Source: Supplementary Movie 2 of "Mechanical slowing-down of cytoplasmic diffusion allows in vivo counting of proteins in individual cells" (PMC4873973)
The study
The authors build a microfluidic device that presses live Escherichia coli between a soft PDMS membrane and a glass coverslip, and use it with sensitive fluorescence microscopy to study low-abundance proteins in single cells.

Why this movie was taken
It is the unpressed condition, with cells lying on an agar pad and no applied pressure, for comparison with cells pressed in the device. The strain constitutively expresses the fluorescent protein mEos2 from a plasmid, free in the cytoplasm. Only the small fraction of mEos2 spontaneously in its red state is imaged (532 nm excitation, HILO illumination, EMCCD camera). Grey level is mEos2 fluorescence plus any cell autofluorescence and camera noise. Single panel, 200 frames, 48 by 69 pixels; 30 ms exposure, played in real time. The exact frame interval is not stated. There is no printed clock or scale bar; effective magnification is 250×, about 64 nm per pixel if the file was not resized.

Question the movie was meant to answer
How does the signal from cytoplasmic mEos2 appear, in space and over time, in unpressed cells at this exposure time?

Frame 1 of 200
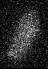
A single rod-shaped *E. coli* cell appears to lie obliquely on the agar pad, its cytoplasm filled with a faint haze of mEos2 fluorescence and some autofluorescence. At the nominal scale the glow is roughly 3 µm long and just over 1 µm wide, fitting one bacterium, though the blurred outline cannot exclude a late-dividing cell. The plasmid makes mEos2 constitutively. With no membrane anchor or known binding partner, this protein of about 26 kDa should wander through the crowded cytoplasm and within the nucleoid. Only the few molecules spontaneously in the red state are imaged here.

The experiment asks whether such molecules can be seen individually without pressure. Small free proteins in *E. coli* typically diffuse at several µm²/s, so in 30 ms each could travel about a micrometre, roughly the cell's width. Its photons would then spread over much of the cell instead of forming a diffraction-limited spot.

The cell's signal is indeed diffuse, with no clear pole, membrane or nucleoid pattern. The bright grains are mostly finer than the expected optical blur of one molecule, and similar, dimmer grains occur outside the cell, so they are probably noise. One frame cannot separate mEos2 from autofluorescence or reveal motion.

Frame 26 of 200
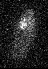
Red-state mEos2 molecules now probably show themselves as a small number of individual emitters moving through the cytoplasm. The haze, spread along the whole cell at first, repeatedly gathers in one half, then the other, while the cell stays in place. A population of hundreds would average out such shifts, so few molecules must dominate the signal. Light now concentrates in a bright patch, roughly 0.5 µm across, on one flank of the upper half.

The patch is broader than the roughly 0.25 µm blur expected of a stationary molecule, but much smaller than the cell. With its halo it carries nearly half the cell's light while haze still fills the rest, so several overlapping molecules probably make it. Similar concentrations flickered in this region earlier, and signal has favoured it for about three exposures, moving by up to 0.4 µm. Chance gathering, brief encounters with something slower, or mEos2 oligomers could explain that; lasting binding is not shown.

The cell's total signal fell by about a quarter over the first half second, then returned almost to its starting level in the last few exposures. Blinking back on or fresh spontaneous conversion must therefore offset bleaching here.

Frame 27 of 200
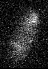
The mEos2 behind the bright patch was not held in place. One frame later, the patch has gone from its flank, and a looser, dimmer concentration lies across the cell near the upper pole, on the opposite flank. The centres are about 0.7 µm apart at the nominal scale. If one molecule made that move in roughly 30 ms, its displacement would fit the several µm²/s known for small free proteins in *E. coli*. This weakens the idea of lasting binding and makes a chance local excursion more likely.

Alternatively, the first emitter blinked or bleached while another, already diffusing or newly red, became visible; two frames cannot settle its identity. The lower half also brightens into a broad, spotless haze, probably from another red molecule roaming during the exposure. Both clouds are much wider than a stationary molecule's blur, as expected when mEos2 keeps moving while its photons are collected.

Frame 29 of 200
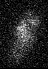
The red-state mEos2 keeps redistributing through the cytoplasm within one or two exposures. The concentration near the upper pole first loosens into haze that fills most of the cell, with no dominant patch. One frame later, signal gathers over the middle and opposite flank of the upper half, leaving a weaker remnant near the pole.

The new cloud is centred about 0.9 µm from the polar one. If one molecule made that trip in about 60 ms, the step again fits several µm²/s, but the intervening haze breaks any track, so its identity is unknown. The cloud is nearly 1 µm across and carries about two fifths of the cell's light. A single free molecule should smear over less than that in 30 ms, so several probably overlap here.

The lower half brightens with the spread, then fades. Its emitters may have moved upward, blinked or bleached; the cell's total signal drops only about a tenth, so movement is enough to explain most of it. Because no site stays bright, stable anchoring looks still less likely.

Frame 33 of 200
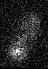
Several red-state mEos2 molecules keep exploring the cell from end to end. The signal splits between the lower half and upper pole, collects into one cloud about 1 µm wide in the upper half, then spreads along most of the cell before concentrating toward the lower pole. The reversals argue against directed transport. The total signal swings by about a quarter between exposures, so blinking or fresh conversion also contributes to these changes, and no single shift can be read as one molecule's step.

Near the lower pole, a small bright core sits inside a halo as wide as the cell. Core and halo together carry about half the cell's light, so probably more than one molecule gathered there for this exposure, with the closed end limiting escape. The core could be one molecule's brief dwell, overlapping emitters or noise. Lasting polar binding or aggregation would require it to persist.

The bright signal's return in the lower half means its earlier dimming there need not have been bleaching. The weak upper glow may be another molecule or autofluorescence.

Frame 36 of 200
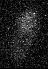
The mEos2 at the lower pole was not retained there: one exposure later the bright core is gone, so stable polar binding or aggregation does not fit. Instead, a compact patch about 0.6 µm wide sits near the upper pole while a broader cloud crosses mid-cell. Their centres are more than 1 µm apart in the same exposure, which strengthens the case for at least two red molecules.

At the same moment the whole cell loses about a quarter of its light, so some emitters went dark rather than merely moving. Bleaching, blinking or a short excursion out of focus could do this.

The signal then thins along the cell, favouring the lower half, before gathering into a cloud about 1 µm wide in the upper half, with the lower half faint. That last shift approaches 2 µm, long for one molecule in roughly 30 ms, so the bright region probably passes from one set of emitters to another. Individual tracks cannot be followed because, without pressure, mEos2's motion smears each molecule across the cell's width.

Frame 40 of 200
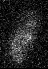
At least two red mEos2 molecules, and probably several, share the cytoplasm, and none settles. One exposure after the lower half had looked nearly empty, it refills while another cloud lies near the upper pole, with centres about 2 µm apart. An emitter may have blinked back on, been replaced by a newly red molecule, or entered from the upper half.

The signal next spreads along the cell, then favours the upper half, where a patch roughly 0.4 µm wide appears on one flank. It is gone one exposure later, so it was probably a brief local excursion or transient encounter rather than anchoring. Most signal now fills the region from mid-cell to the lower pole, nearly 2 µm long, with a weaker remnant above.

The cell's total light has risen by almost half since the lower half dimmed, so part of the loss then was reversible and emitters really were added. One fast molecule could not supply a smear this long and bright; overlapping, diffusing molecules fit better.

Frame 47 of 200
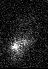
Red mEos2 briefly recurs at the lower pole, then moves on. A patch about 0.5 µm wide stays there for two consecutive exposures while a second cloud, about 2 µm away, drifts toward mid-cell, again favouring at least two emitters. Two exposures are too few to show binding. The closed polar cap could have slowed escape, or different molecules could have visited in turn. By the next exposure the signal has spread through the lower half.

The emitters then gather in the lower half and mid-cell, and the upper half falls to about a quarter of its starting brightness. Because the total barely changes, most of that is redistribution rather than bleaching. So large a fall in one half also shows that much of the earlier haze came from roaming mEos2, not from a fixed autofluorescent background.

Now a bright patch about 0.5 µm wide sits on one flank, with a dimmer arm crossing the cell. Patch and surrounding halo hold more than half the cell's light, so two or more overlapping molecules are more likely than one that lingered and then moved.

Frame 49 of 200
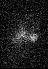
Red mEos2 leaves the flank where it had concentrated, so that gathering was not anchoring. One exposure later, a compact patch less than 0.5 µm wide sits on the opposite flank near mid-cell, while a looser cloud over 1 µm long fills the lower half. Their separation of more than 1 µm within one exposure again favours at least two emitters. They may be molecules from the bright patch and its dimmer arm, but which went where cannot be told.

The new flank patch then shifts only about 0.3 µm and becomes more diffuse. Free diffusion with the cell envelope blocking one side, a brief encounter, or successive visits by different molecules could explain this; two exposures cannot show binding. Meanwhile, the lower cloud gives way to a broad smear across mid-cell, about 1 µm away, a plausible diffusive step, although blinking could mimic it.

The third of the cell next to the lower pole now falls to about a quarter of its starting brightness, as the upper half did earlier. Its mEos2 probably moved to mid-cell, but the total is also down by about a fifth over two exposures, so an emitter may have gone dark.

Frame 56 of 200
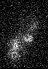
Red mEos2 still roams the whole cytoplasm, and at least three molecules are probably emitting. The earlier flank patch shifts about 0.4 µm along its side, then dissolves into haze across the upper half and mid-cell, so its short stay there was not anchoring. Signal later collects in the upper half, moves about 0.6 µm into the lower half, and appears as two patches about 0.5 µm apart.

In the latest exposure, a patch about 0.6 µm wide lies near mid-cell, a brighter two-lobed cloud over 1 µm long fills the lower half, and a faint trail reaches into the upper half. The paired patches could have diffused apart, each moving roughly half a micrometre. The two lobes could be two molecules or one that lingered twice.

The cell's signal had sunk to little more than half its starting level, as expected if bleaching is slowly using up red molecules. In this one exposure it jumps by about half, so a newly red or unblinked mEos2, probably more than one, has partly refilled the pool.

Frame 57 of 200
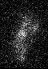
The red mEos2 molecules spread back through nearly the whole cytoplasm within one exposure, so neither the two-lobed cloud in the lower half nor the mid-cell patch marked a binding site. The lower cloud thins into even haze reaching the lower pole, and brighter signal now fills much of the upper half. The cell's total light is unchanged, so the emitters have redistributed rather than bleached.

One patch about 0.5 µm wide remains distinct, near mid-cell on the opposite flank from the previous one. It lies about 0.5 µm from the old patch and 0.9 µm from the nearer lobe, so a molecule from either could have diffused there. A weaker patch on the far flank of the upper half, about 0.8 µm away, may be another molecule. With the lower haze, this makes three emitters a minimum, but their smears overlap too much to count or track them.

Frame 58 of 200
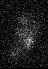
The mid-cell concentration of red mEos2 also proves mobile: one exposure later its old flank holds only weak haze, and a looser cloud about 0.7 µm wide lies on the opposite flank, slightly into the lower half. The centres are roughly 0.6 µm apart, a plausible step for a free protein diffusing at several µm²/s over about 30 ms. The haze left between them could be the same molecule's path during the exposure, or a second emitter.

A molecule from the lower haze could equally have supplied the new cloud, since that haze thins to a weak streak near the lower pole as the cloud appears. The far-flank patch in the upper half fades too, while faint signal lies nearer the upper pole.

The whole cell loses about a third of its light in this single exposure, cancelling the recent jump. Redistribution cannot do that, so one or more emitters blinked, bleached or left focus; so abrupt a loss fits a small number of molecules going dark.

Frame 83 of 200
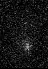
The cytoplasm loses most of its emitting mEos2 here. The cell's signal falls by about three quarters, with partial recoveries on the way, to little more than one compact patch's worth, so only one or two molecules probably remain lit. Bleaching best explains so large a fall, though blinking could contribute.

With so few left, one emitter can be followed, and it is unexpectedly slow. A bright patch only 0.3–0.4 µm wide stays in the polar part of the upper half for six consecutive exposures (roughly 0.18 s), shifting 0.1–0.5 µm each time. Its apparent diffusion is about 1.4 µm²/s, against 11.4 µm²/s for free mEos3.2 in E. coli and only 30–40% slowing at the poles [PMC9374337]. A free molecule should smear over about 0.4 by 0.7 µm each time, so a chance run is unlikely. It may be an oligomer or a molecule riding on something large; it moves too much for a fixed anchor.

As this patch fades at the pole, another compact patch lies near the opposite pole, over 2.5 µm away in the same exposure, so probably a different molecule. It then moves about 0.5 µm per exposure, ending in the lower half with the upper half nearly dark, which shows how weak autofluorescence is.

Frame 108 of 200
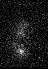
Red mEos2 recovers to at least two, and at times probably three or more, emitting molecules. The cell's signal roughly doubles over the interval, so blinking back on or fresh spontaneous conversion now outpaces bleaching. The lower-half patch gives way to a cloud about 0.9 µm wide in the upper half, with the lower half almost dark, then to a faint mid-cell smear and a split haze. Later, a compact patch about 0.3 µm wide near mid-cell coexists with broad haze in the lower half.

Several compact patches then appear in the lower half. One of them, about 0.3 µm wide, is very bright beneath haze reaching into the upper half, but the next exposure leaves only weak signal near it, and light then shifts to mid-cell and to the tip of the lower pole. Now a core about 0.3–0.4 µm wide with a wider halo lies about 0.3 µm from that bright site, while another cloud occupies the upper half.

Because the signal left in between, the two nearby patches do not show one bound molecule or a fixed aggregate. Each could be a brief local dwell of a diffusing molecule, or of a more slowly moving mEos2, and different molecules could have made them.

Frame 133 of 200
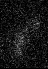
Red mEos2 rises briefly, then drops from probably three or more emitting molecules to one or two, and those that remain still travel the length of the cell. The signal first peaks, with a bright concentration toward the lower pole and a separate cloud in the upper half. The lower one shifts about 0.5 µm toward the pole and back again within four exposures, rather than staying put, and one exposure later has dissolved into haze, so this was no slowed molecule or stable aggregate held in place.

The clouds keep trading places. A patch about 0.5 µm wide lights the tip of the lower pole for a single exposure, then the whole cell fades to a faint haze. Signal returns as a chain of patches along the cell, gathers over the upper half with the lower half nearly dark, and drops weakly into the lower half. Each fade reverses within a few exposures, so blinking, newly red mEos2 or return to focus must restore emitters, while bleaching probably explains the lower average.

Now thin haze runs over 2 µm along the cell, with a weak concentration near the upper pole. That is long for one molecule's path in 30 ms, so at least two emitters probably share it.

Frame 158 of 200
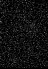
The cell has probably lost all its emitting mEos2, at least for these last two exposures. At first, two patches about 0.7 µm apart in the lower half coexist with a cloud near the upper pole, favouring two or three red molecules. Signal then occupies mainly the lower half, fades, and returns there.

A first near-complete dark spell follows, lasting about two exposures. It reverses: a broad cloud appears near mid-cell, then a compact patch about 0.4 µm wide near the lower pole beside a fainter cloud, then a single cloud in the upper half, shifts that freely diffusing molecules could make. Within a few exposures even that goes, leaving only a doubtful trace.

The successive losses suggest stepwise bleaching of a few molecules, but the reversal shows that blinking, defocus or fresh conversion is mixed in, so this darkness need not be final. What remains within the cell outline is only about a twentieth of the starting signal. Autofluorescence must therefore be very weak, and the previous long haze was more likely mEos2, probably more than one molecule.

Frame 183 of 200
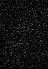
The cell's emitting mEos2 returns almost at once, then goes dark by stages. The exposure after the empty one already shows signal again, around mid-cell and in the lower half. Later it appears there as two patches about 0.9 µm apart. It then forms a broad cloud crossing the cell, followed by a weaker smear over 1 µm long from mid-cell into the upper half. So the earlier darkness was not final loss: an emitter blinked back on, a new molecule turned red, or one returned to focus. Two emitters could make the paired patches, but one molecule roaming about 1 µm within the exposure could too.

Two empty exposures follow, then a single faint, broad cloud near mid-cell that is almost gone one exposure later. After that the cell stays at background for five consecutive exposures, roughly 0.15 s. A freely diffusing molecule should cross the cell's depth in about 0.1 s, so defocus alone is unlikely to hide it throughout. Bleaching or a dark state fits better. Red mEos2 can stay dark for about 0.1–0.2 s between bursts in other work [PMC3144238], so this spell is short enough to be blinking. The vanished cell outline again indicates very weak autofluorescence.

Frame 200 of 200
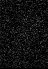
Red mEos2 lights up twice more before the cell goes dark again. Two exposures into the interval, a cloud about 0.8 µm long appears near the lower pole, with fainter haze up one flank, and it lasts for two exposures. It is far wider than a stationary molecule's blur, so the emitter was probably still diffusing, although overlapping emitters could look similar. About 0.2 s later a weaker signal grows in the lower half and becomes a faint patch on one flank of the upper half near mid-cell, then fades over two more exposures. One molecule blinking back on could make both, or two could have turned red.

The final five exposures, roughly 0.15 s, show no convincing signal. Because dark gaps of similar length have just reversed, this one cannot be called final bleaching.

Throughout, unpressed cytoplasmic mEos2 appears mostly as shifting smears up to the width of the cell. Compact patches form too, and one lasted several exposures while still wandering, but none stayed fixed as an anchored molecule should. The dark exposures added together keep only a dim trace of the cell, about a twentieth of the starting signal, so autofluorescence contributes little.

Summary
Plasmid-made mEos2 diffuses through the *E. coli* cytoplasm, and the few molecules spontaneously in the red state reveal its motion. Times assume continuous 30 ms frames. At the start, haze fills the roughly 3 µm cell; judged against the later isolated patches, about ten molecules are lit. From about 0.8 to 1.7 s (frames 26–58) the signal repeatedly splits, gathers and spreads, while its total swings by a quarter to a half between exposures and drifts down. By 2.4 s (frames 75–83) only one or two molecules remain lit, and one moves slowly near a pole for about 0.18 s. Signal recovers to several molecules by 3.3 s (frame 110), then falls through a series of reversible dark spells from about 4.5 s. Brief returns come near 5.3, 5.6 and 5.8 s, and the last 0.15 s is dark. The reversals fit blinking or newly red molecules; the overall decline fits bleaching.

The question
Mostly answered for this one cell. Unpressed cytoplasmic mEos2 appears mainly as irregular clouds about 0.5–1 µm wide or longer smears, shifting from exposure to exposure and finally vanishing. Frame 1 shows cell-wide haze; frames 26–27, 33–36 and 56–58 show patches forming and dispersing; frames 158–200 show intermittent, then absent, signal. One molecule diffusing at the 11.4 µm²/s measured for free mEos3.2 [PMC9374337] should smear over about 0.4 by 0.7 µm in 30 ms, and the end-to-end imbalance of light decays over a few exposures at about the rate expected for it. Motion during the exposure therefore best explains the blur, with overlap of several molecules adding to it early on. Autofluorescence contributes only about a twentieth of the starting light. In the paper's pressed movie, by contrast, most molecules appear as spots about 0.3–0.4 µm wide, many at a time. Early molecule numbers and identities stay uncertain because smears overlap and emitters blink.

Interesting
Darkness is reversible. Signal returns after dark spells at frames 148–149, 157–158, 175–176, 179–184 and 189–191. I am sure of the returns, not their cause. Dark times of 0.1–0.2 s are known for red mEos2 [PMC3144238], so blinking is the likeliest, with fresh spontaneous conversion possible. Dark-time statistics from fixed cells at several 532 nm powers could separate them.

Some molecules look slow. In frames 74–79 one patch 0.3–0.4 µm wide wanders near a pole at about 1.4 µm²/s, roughly a tenth of the free value, too compact for too long to be easy chance. The 30–40% slowing reported for *E. coli* poles [PMC9374337] is not enough. An mEos2 oligomer or attachment to a large mobile complex are my guesses, with moderate confidence that the slowing is real. Strobed illumination of a few milliseconds in many cells, and a more monomeric variant such as mEos3.2, would test this.

The cytoplasm appears continuous through mid-cell. Haze and smears cross it (frames 1 and 49), with no lasting exclusion from the central region where nucleoid DNA may lie. I am moderately sure there is no large barrier, but projection and overlapping emitters limit this. DNA and membrane stains with single-molecule tracking, or half-cell photobleaching of abundant mEos2, would test it.

